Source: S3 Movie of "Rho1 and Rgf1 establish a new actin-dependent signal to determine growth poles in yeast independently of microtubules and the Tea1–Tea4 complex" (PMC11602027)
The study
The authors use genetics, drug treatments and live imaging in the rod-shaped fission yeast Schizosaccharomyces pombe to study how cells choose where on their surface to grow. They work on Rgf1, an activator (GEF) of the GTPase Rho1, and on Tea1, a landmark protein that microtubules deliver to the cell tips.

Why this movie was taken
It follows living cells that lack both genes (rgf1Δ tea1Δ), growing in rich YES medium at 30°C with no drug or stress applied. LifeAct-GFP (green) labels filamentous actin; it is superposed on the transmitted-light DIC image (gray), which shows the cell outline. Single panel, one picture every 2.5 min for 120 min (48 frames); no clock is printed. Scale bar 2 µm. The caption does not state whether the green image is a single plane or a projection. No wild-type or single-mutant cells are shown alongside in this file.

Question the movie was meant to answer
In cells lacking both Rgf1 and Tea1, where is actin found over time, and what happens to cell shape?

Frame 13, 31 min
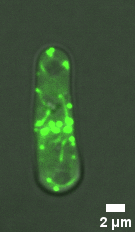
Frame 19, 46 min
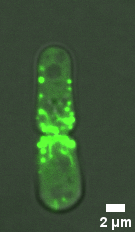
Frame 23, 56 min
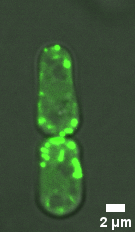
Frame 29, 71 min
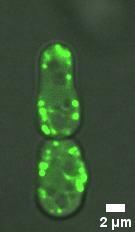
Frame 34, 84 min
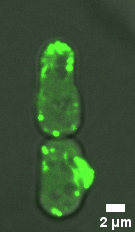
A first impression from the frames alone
The side-branch site may slip from the new end along the flank before it locks, rather than forming de novo. Seen: at 46 min dense actin sits at the new end, with a cluster at the corner and a cable running down this flank. At 51 min separate patches lie just behind that corner, at 54 min a nearly continuous chain links the new end to mid-flank, and by 56-64 min the densest actin is further back, at the later branch site. By eye its centre moves roughly 1-1.5 µm in about 13 min, then stays fixed relative to the body while the bulge grows. Inference: a polarity zone assembled after separation may lose its hold on the new end, slide, and be trapped once growth begins. Earlier notes treat the flank actin as shifting clusters and do not separate sliding from a new site. At 2.5 min sampling, successive short-lived patches could imitate sliding.

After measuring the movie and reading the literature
Side branch probably starts in place, not by sliding
In the one mutant yeast cell filmed, actin marking the future side branch appeared about 3 µm down the flank within minutes while some actin remained at the newly made end, which argues against a slow slide from that end but cannot rule out a slip lasting five minutes or less.

First, what could not be done. Deciding between a sliding zone and a new one needs active Cdc42 imaged every few seconds in many sister pairs. Here there is 1 branching event in 1 cell, with actin every 2.5 min, and 0 of 3 other movies opened shows a branch after division. A test added on checking also limits the answer: a slide lasting 5 min or less that leaves half the actin behind would look like this movie.

In tea1Δ cells an end that did not grow in the previous generation usually fails, and the daughter that inherits it grows from the new end instead. That the lower daughter here inherited such an end is inferred from the paper's text. It makes a side branch. The first reader proposed that a zone slipped from its new end along the flank until growth locked it.

The images described are real: dense new-end actin at 46-49 min, patches behind the corner at 51, a chain at 54, and a dominant flank cluster by 56-64 min. The gradual travel is not confirmed. The body itself moves 0.74 µm from the septum as the new end bulges. With the old end as reference, flank actin rises within one interval at about 3.3 µm, and its largest cluster shows no trend from 51 to 66 min. A slide of 10 min or longer matched 0 of 400 simulated runs in each of 6 settings.

Several measurements weaken the case for a new site. Actin retained at the new end ranges from none to 65% with threshold and band width. There is no clean dark gap between the zones. All 3 control flanks show one-step rises as large, although none lasts beyond 2 frames against 20 on the branching flank. Patches sat near the site before the rise, and a late 0.5-1 µm step has p 0.058.

I therefore put a new flank site at about 70%, a fast slip or split at 20%, and the slow slide at 5%. What is seen is the order and place of actin; the cause and any role of Rgf1 or Tea1 in choosing the site are untested here. In S5 the single branching cell, a stressed tea1Δ, forms its Rgf1 crescent in place.

The paper already states that growth machinery is organised 'at a new site on the lateral side', and Fig 6D draws misplaced growth without a path. The nearest earlier result is tea1Δ fic1Δ daughters that should grow at the new end but branch. Little is new beyond one time course.

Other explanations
(1) Slow slide (10 min or longer, as the first reader described, 46-64 min): about 5%. Against: 0 of 400 simulated runs in each of 6 settings match; cluster already at 3.3 µm at 51 min.

(2) Fast slip or split of the new-end zone in 5 min or less, around 49-54 min: about 20%. For: corner cluster, cables along this flank, chain at 54 min, no clean gap; simulations allow it if tip actin is left behind. Against: needs half the zone to stay behind, which is close to saying two zones coexist.

(3) Site seeded by stray flank patches present at 43-49 min: a form of de novo assembly. Against a specific cue: 3 of 3 control flanks also get patches, without persistence.

(4) Short-range wandering of the flank zone by 0.5-1 µm before anchoring: about 30% as an add-on to any of these. p 0.058, driven by one step at 66-69 min; patch turnover explains it as well.

(5) Drift or focus artefact: about 5% as the whole explanation. Body displacement supplies about 0.74 µm of the apparent shift, but the flank signal is real.

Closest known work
Nearest: PMC3475658 (opened, passages). In tea1Δ fic1Δ, T-shapes arise in daughters that should grow at the new end but grow at neither end, with division machinery persisting at fic1Δ new ends. Same kind of daughter and outcome; differs in gene and in not tracking actin at the site. What is left as new: only a 2.5-min time course of flank actin in 1 rgf1Δ tea1Δ cell.

PMC5106388 (opened, passages): Cdc42-module proteins leave tips and form side patches under LatA or Sty1 activation; stress, not division.

PMC3240611 (opened, passages): in spheroplasts an Scd2 patch forms and is stabilised where the growth zone forms, before shape change; no new-end origin.

PMC13741952 (opened, passages): in tea1Δ, old ends without growth history fail and growth is at the new end only.

PMC6080602 (opened, passages): microtubule-targeted Tea1 at sides can start branches; not applicable without Tea1.

PMC6070293 (abstract only): exploratory mating patch that stabilises.

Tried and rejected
Septum-based coordinates: replaced by old-end registration because the cell lengthens and bulges at separation. Automatic septum rows before frame 17 were wrong and not used; the first mask cut the cell at row 200 and was redone. Whole-flank centroid: rejected, mixes coexisting zones. First toy test simulated only one slow slide with the tip emptied; the observed values lay at or slightly below its new-site range (0.58-0.98, 0.78-1.26). Replaced by a check, which shows fast slides with residual tip actin fit. 'Gap between zones' as evidence: dropped after a check. Size of the one-step jump as evidence: dropped, since control flanks jump too; persistence kept. Rgf1 centroid in S5 unusable before 15 min and in image coordinates later; judged by eye. Searches for wander-then-lock in vegetative cells gave no direct precedent.

